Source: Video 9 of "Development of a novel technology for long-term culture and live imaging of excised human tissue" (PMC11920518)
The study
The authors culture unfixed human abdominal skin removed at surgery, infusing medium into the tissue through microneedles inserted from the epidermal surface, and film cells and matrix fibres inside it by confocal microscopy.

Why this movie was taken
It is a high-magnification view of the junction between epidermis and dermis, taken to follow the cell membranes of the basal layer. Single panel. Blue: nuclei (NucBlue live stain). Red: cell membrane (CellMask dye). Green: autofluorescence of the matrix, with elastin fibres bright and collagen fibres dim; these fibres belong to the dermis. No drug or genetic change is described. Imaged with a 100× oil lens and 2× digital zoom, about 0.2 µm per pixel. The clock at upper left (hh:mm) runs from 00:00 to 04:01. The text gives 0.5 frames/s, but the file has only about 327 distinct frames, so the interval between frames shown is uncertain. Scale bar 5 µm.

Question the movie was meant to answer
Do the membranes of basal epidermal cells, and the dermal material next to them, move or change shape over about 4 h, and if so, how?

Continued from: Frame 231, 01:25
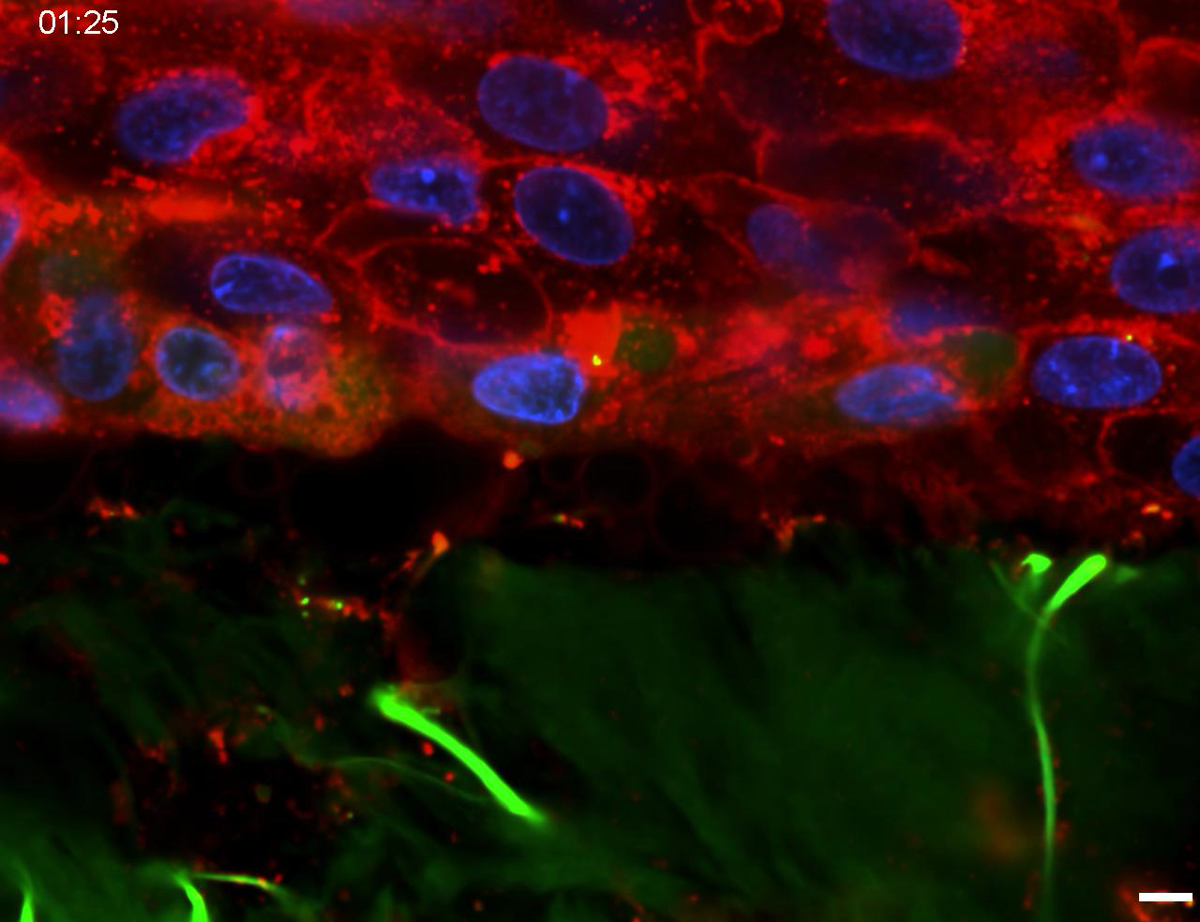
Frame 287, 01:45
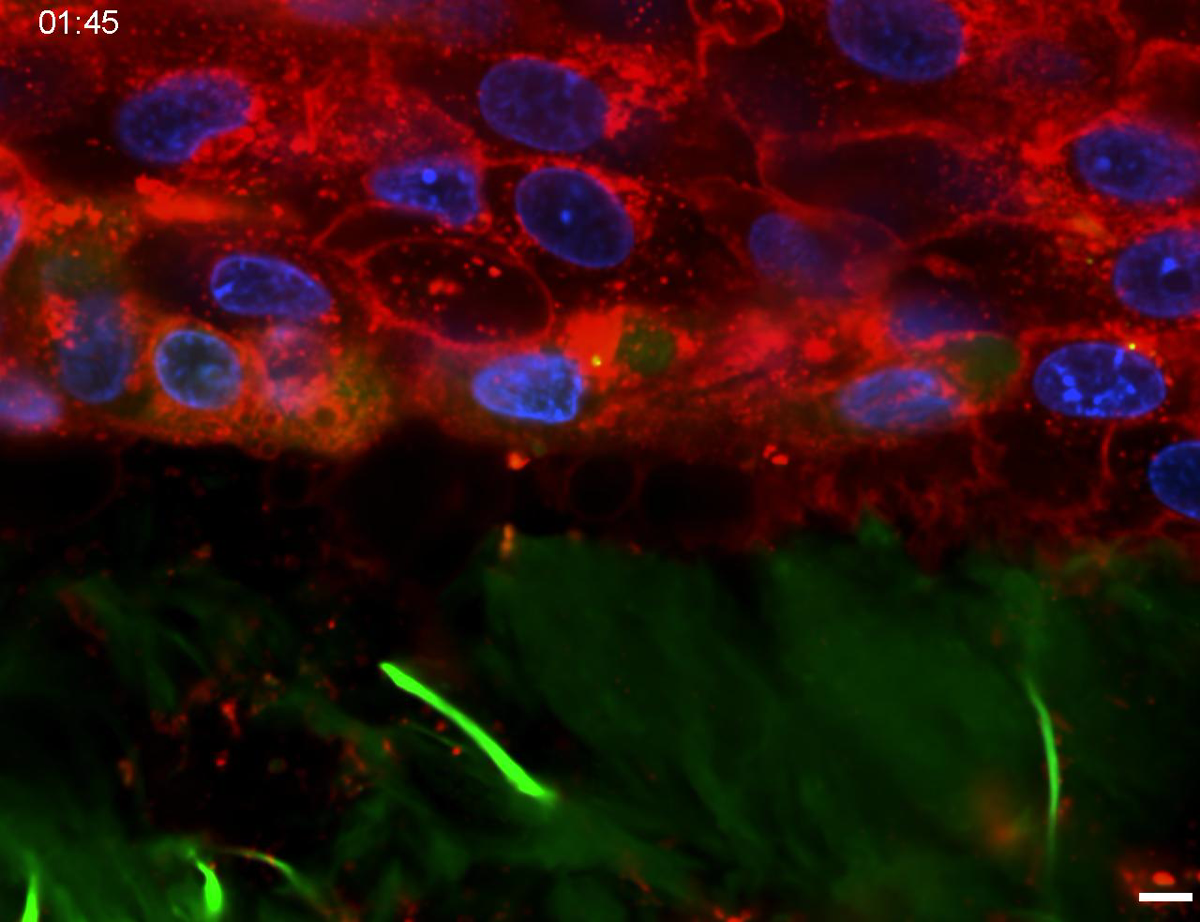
The basal keratinocytes keep remodelling their lower membrane as the dermis closes in. Near the branched strand the pleated sheet rounds into lobes by about 01:27, breaks into ragged folds by 01:38, and sends out a tapered finger about 3–4 µm long between 01:43 and 01:45. Fast-moving ridges still run mostly toward the cell body, as retrograde flow would, while borders and nuclei above stay nearly fixed. The edge may be probing the approaching collagen, though no adhesion is labelled.

The thick elastin rod rises about 2.5 µm and thins. The branched strand loses its two tips in turn, the last by about 01:39; elastin is long-lived, so an oblique fibre leaving focus is far likelier than degradation. The granule-bearing cell's processes break up over the same minutes, while an autofluorescent, CellMask-positive body sharpens at the collagen edge.

More of the low keratinocyte's nucleus enters view. A neighbouring basal nucleus shows brighter chromatin clumps from about 01:28. Its size and smooth outline hold, so a new slice through heterochromatin is likelier than early mitosis or apoptosis, though neither is excluded.

The 6–7 µm outline persists without visible retraction, so smooth swellings and mobile folds exist side by side.

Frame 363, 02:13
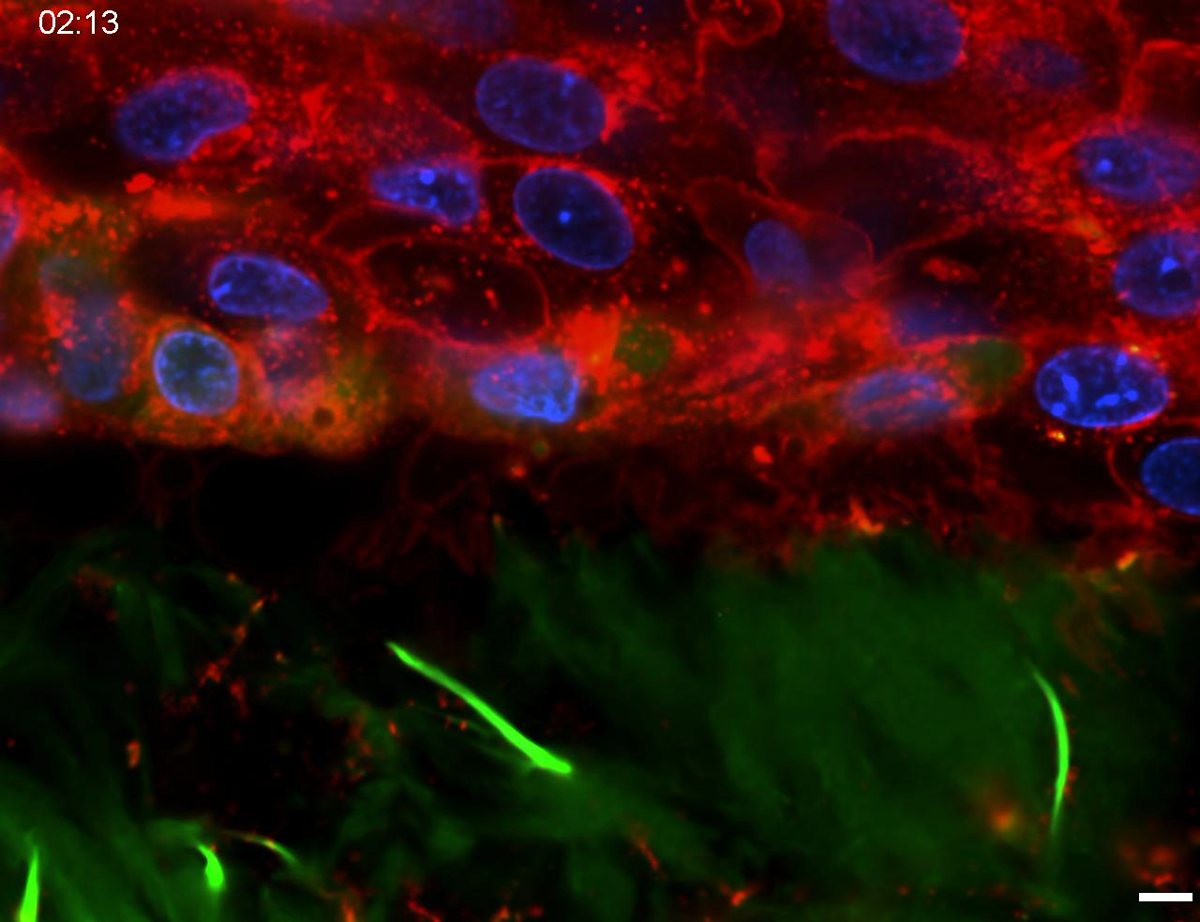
Ruffling now spreads to the undersides of the central basal keratinocytes. From about 01:49 folds grow beside the 6–7 µm outline, and by 01:59 ragged CellMask-positive sheets reach the collagen edge. A bright fold rises from near the dermis toward the cell body by about 5 µm between 02:02 and 02:07, roughly 1 µm/min; the elastin rod advances only about 2 µm in the whole 28 minutes. Fast ridges again move mostly toward the cell body. This fits retrograde flow in membrane protrusions, which actin and myosin could drive, though neither is labelled. By 02:13 the edge is a row of parallel fingers.

Depth is also changing: the collagen block dims and the granular body at its edge is nearly gone by 02:13. That may explain why the 6–7 µm outline, clear until about 01:56, fades by about 01:59–02:04 without shrinking to a point, while CellMask closes around a dark space nearby by about 02:08. It explains the folds less well, because elastin, nuclei and upper borders keep their shape as the folds rearrange within minutes.

The other elastin strand rises about 1 µm, so the dermal creep continues more slowly. The clumped basal nucleus keeps its smooth outline, weakening the case for mitosis or apoptosis.

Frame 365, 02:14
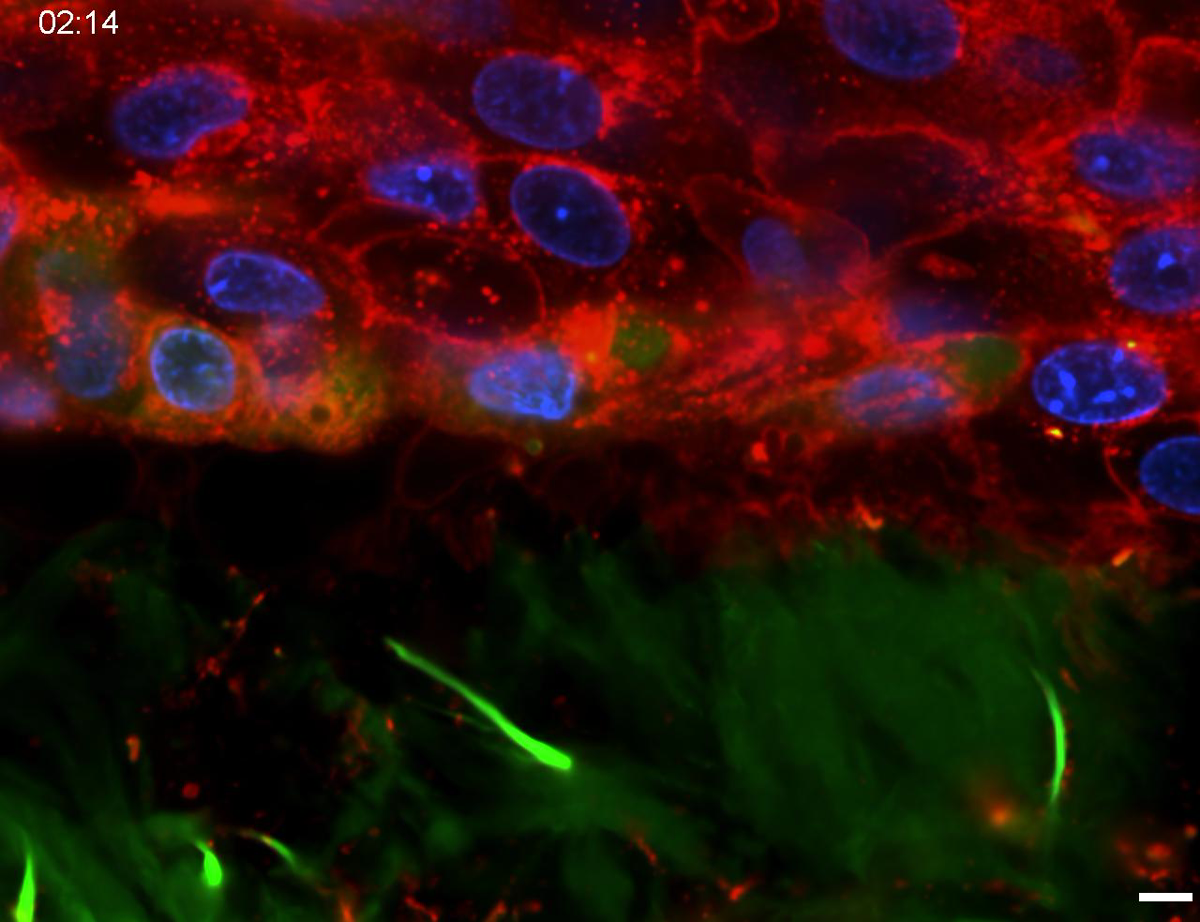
The whole tissue steps slightly in about a minute, probably because it slips relative to the optical section rather than because cells act. Basal nuclei and elastin strands shift by similar small amounts, roughly 0.3–0.5 µm, so this step adds little to the dermal creep; at 01:07 the dermis had moved much more than the nuclei. Collagen haze resolves into separate bundles with dark gaps, and the granular spot at the tip of one bundle dims, as expected if a slightly different depth is now in view.

Beneath the central basal keratinocyte, rounded CellMask outlines about 6 and 8 µm across become clearer, as do two smaller profiles of about 2 µm beside a bright clump. Traces of them were already there, so they are probably existing blebs or folded basal membrane, not new swellings. Rounded profiles and ruffled folds therefore coexist under the same cells. The basal nuclei keep their outlines and chromatin pattern.

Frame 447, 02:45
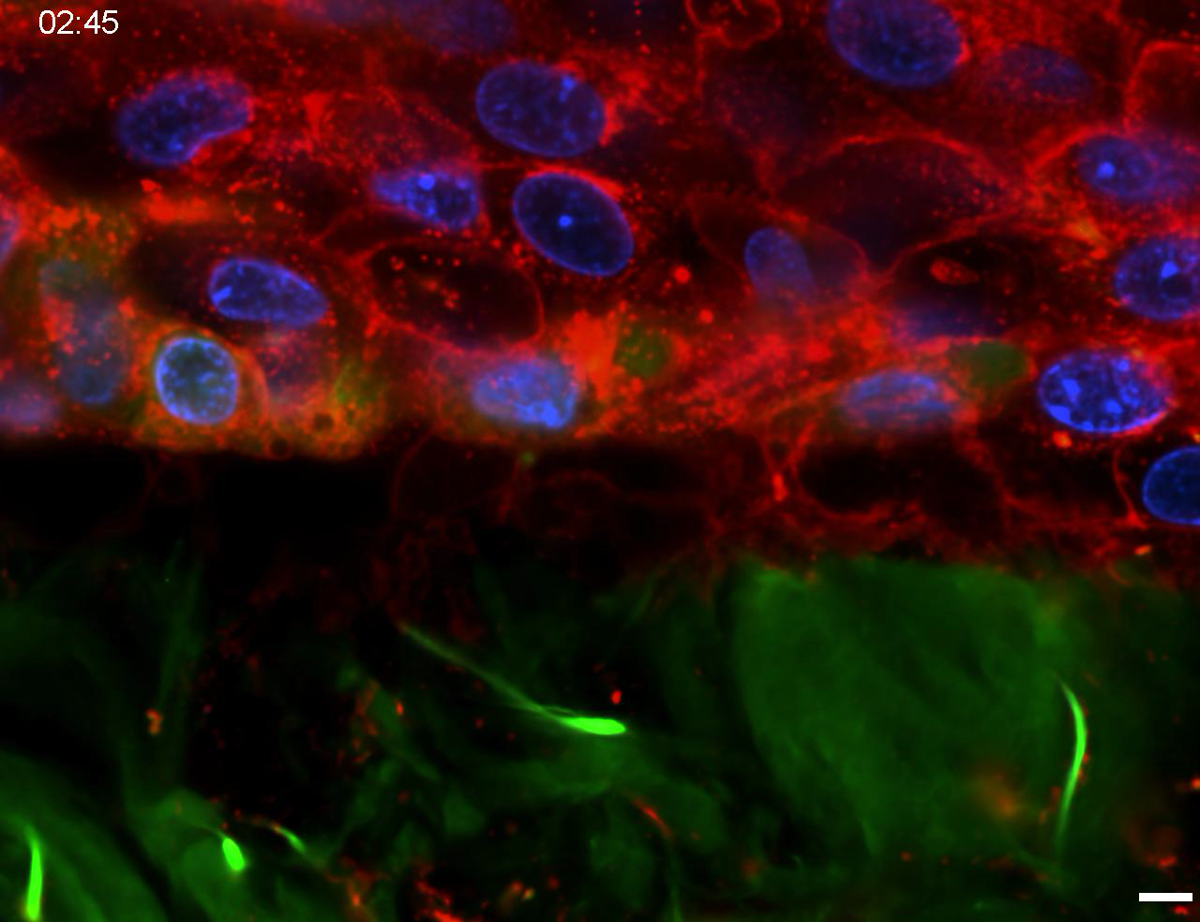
The lower membranes of the central basal keratinocytes keep rearranging, while nuclei and upper borders stay put. Tongues and folds appear, merge and vanish within about four to seven minutes: a network beneath the central cell at 02:24–02:28 is replaced by a forked process at 02:33 and by small loops at 02:45. The elastin rod and epidermal borders keep nearly the same shape over such short spans, so sectioning alone explains this poorly. Protrusion and withdrawal now occur about equally, with no consistent flow toward the cell body.

Farther along, ragged material gives way to smooth, connected borders that from about 02:35 enclose a dark profile roughly 18 by 8 µm. Its size and the borders it shares with nucleated neighbours suggest a basal keratinocyte cut away from its nucleus, so some profiles I called swellings may be cell bodies; a large bleb is still possible.

The dermal matrix shifts mostly along the junction: the curved elastin strand moves about 2 µm sideways and slightly away from the basal layer, while basal nuclei drift about 0.8 µm toward the dermis. The rod's thick end rises about 3 µm and swings sideways as its upper shaft dims, as an oblique fibre sliding through focus would. The clumped nucleus shows no sign of division.

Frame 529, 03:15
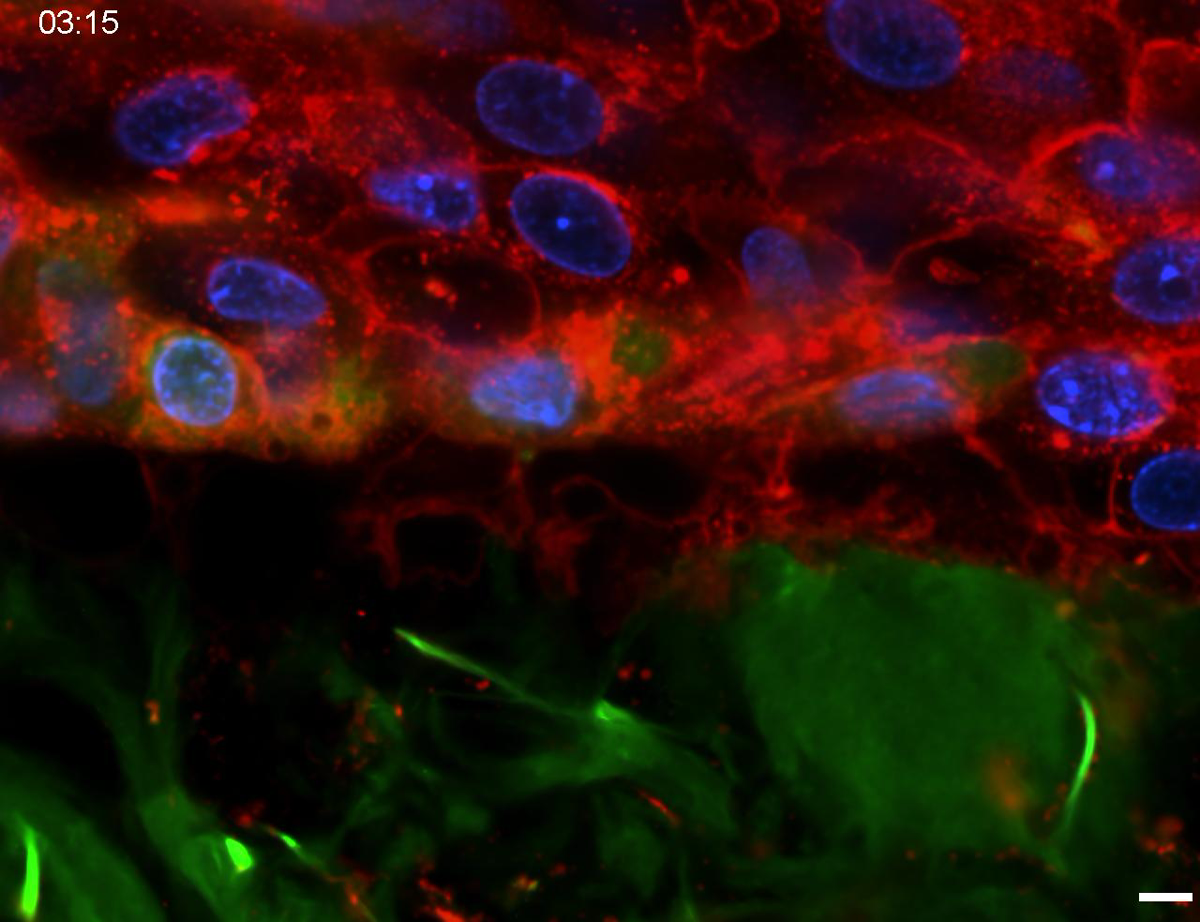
The central basal keratinocytes push out and withdraw membrane processes while the dermis hardly advances. Between about 02:52 and 03:00 a tapered tongue reaches roughly 5–6 µm toward the dermis, and it is gone by 03:05; a ridged sheet beside it then extends, narrows to a point by about 03:10 and draws back into a stubby fold by 03:15. These cycles take about ten minutes, slower than typical blebs, and the pointed, ridged shapes look more like lamellar protrusions. The rod and the epidermal borders change far less in that time, so active movement is likelier than sectioning, though membrane loosened from its anchorage could also drift in fluid.

Beneath the central cell, CellMask closes around a dark space from about 03:00 and by 03:15 outlines a pocket roughly 8 µm wide, fringed with stubby folds. Nearby, a closed oval becomes an arch continuous with a long wavy border. These slower changes may owe more to depth: the rod's far tip sharpens as its thick end fades, although it advances only about 1.5 µm.

CellMask puncta near the rod change position back and forth by up to 3 µm, so they may be vesicles or debris loose in fluid, if these are the same particles. Basal nuclei remain intact.

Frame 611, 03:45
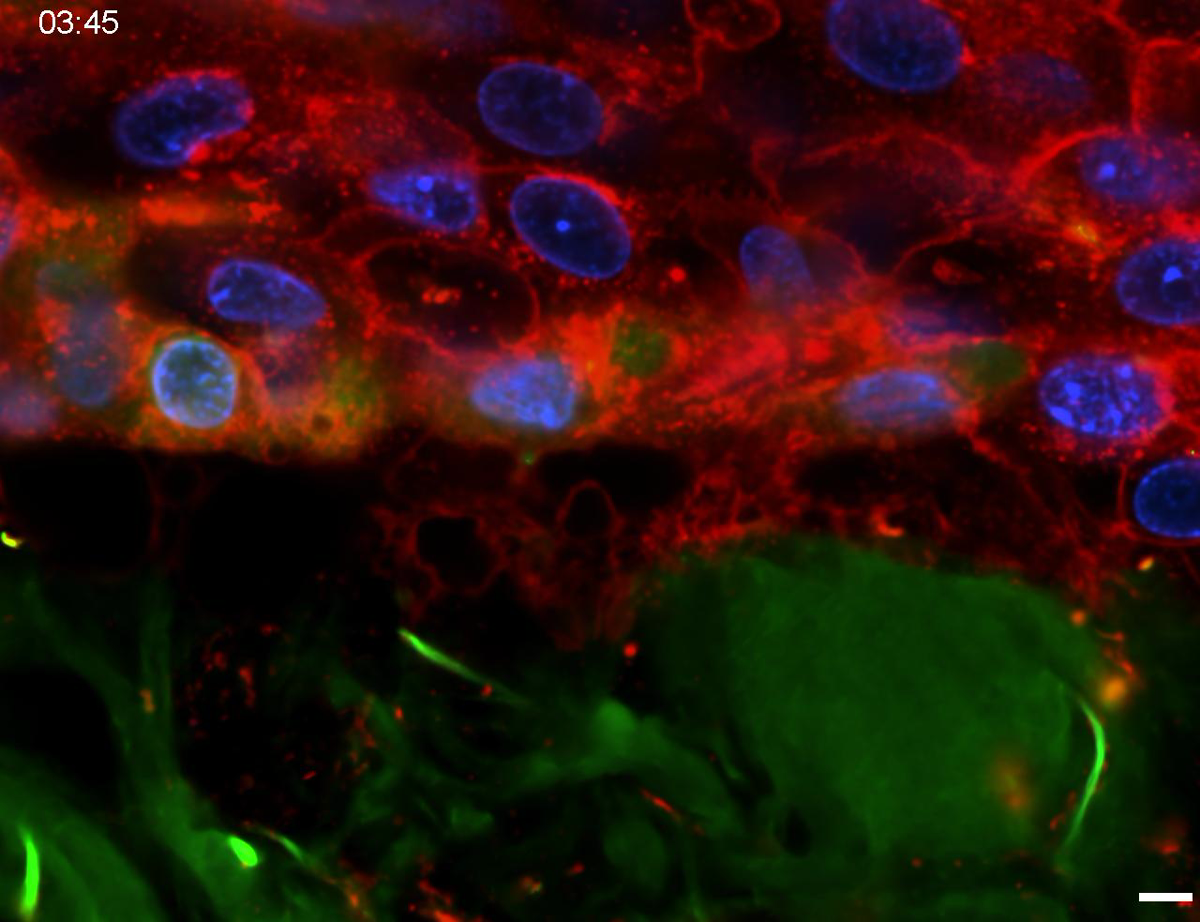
The dermis has nearly stopped, yet the basal keratinocytes keep moving their lower membrane, which separates the two processes. The elastin rod's visible tip stays within about 0.5 µm, while beneath the neighbouring keratinocyte a process extends about 7 µm into the dermis between 03:15 and 03:20 and has withdrawn by about 03:27. A blunt lobe and then a narrow spike follow under the central cell by 03:41. Nuclei, upper borders and the rod hold their shape over the minutes in which this fringe rearranges, so membrane protrusion is much likelier than sectioning.

Depth still drifts slowly: the rod's shaft and thick end fade in place, the curved strand shifts about 1 µm along the junction and 1.5 µm away from the epidermis, and collagen spreads about 8 µm along the junction, mostly after 03:30, more likely another slice of the bundle than new matrix.

The pocket's membrane closes into a smooth outline by about 03:36, then becomes scalloped and slightly smaller by 03:45. The arch tightens to a dome about 4–5 µm wide. Slow folding or sectioning could explain both.

An autofluorescent, CellMask-positive body sharpens beside the collagen from 03:30, probably a granule-bearing cell entering focus. Basal nuclei remain intact.

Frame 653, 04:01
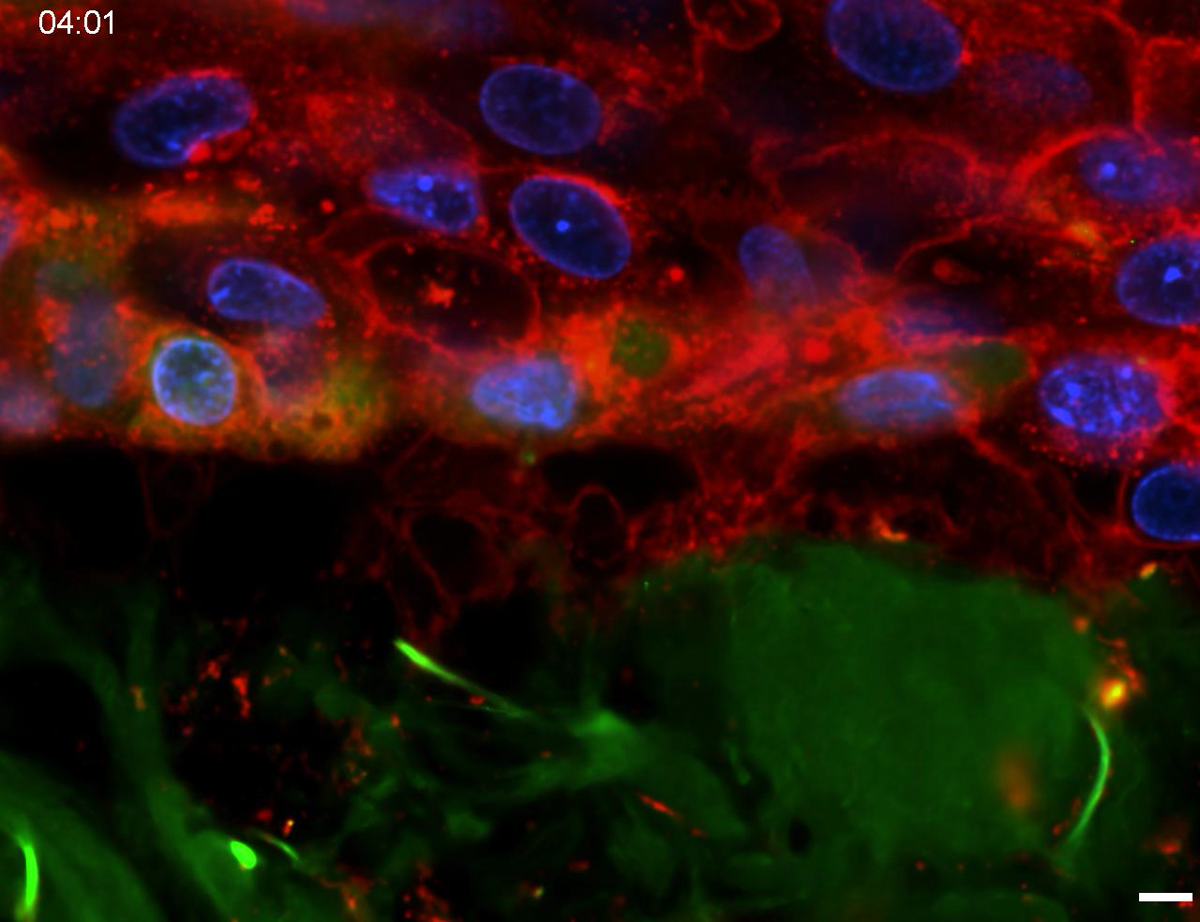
The dermal advance has stopped and slightly reversed: the elastin rod's tip backs away from the epidermis by roughly 0.6–1 µm, gradually, while the curved strand shifts a little sideways and away too. Swelling that has peaked or matrix that is relaxing could do this, although the rod also thickens and the collagen's near flank dims, so oblique sliding through focus still contributes.

The basal membrane stays mobile but calmer. Below the dome, a ragged lobe divides and re-forms its folds every few minutes, then shortens and fades by 04:01. The scalloped pocket smooths into a rounded triangle by about 03:53 and lengthens to roughly 8–9 µm, a smaller loop appears below it toward the rod, and the dome becomes an almost closed oval. These larger outlines change gradually, so sectioning explains them nearly as well as remodelling; the quick changes in the lobe do not fit it.

The basal nuclei stay intact and nearly still, and the clumped one never divides. Over four hours the keratinocytes' undersides repeatedly extended and withdrew membrane, separately from the passive shift of the dermis, although the cytoskeletal cause is not shown.

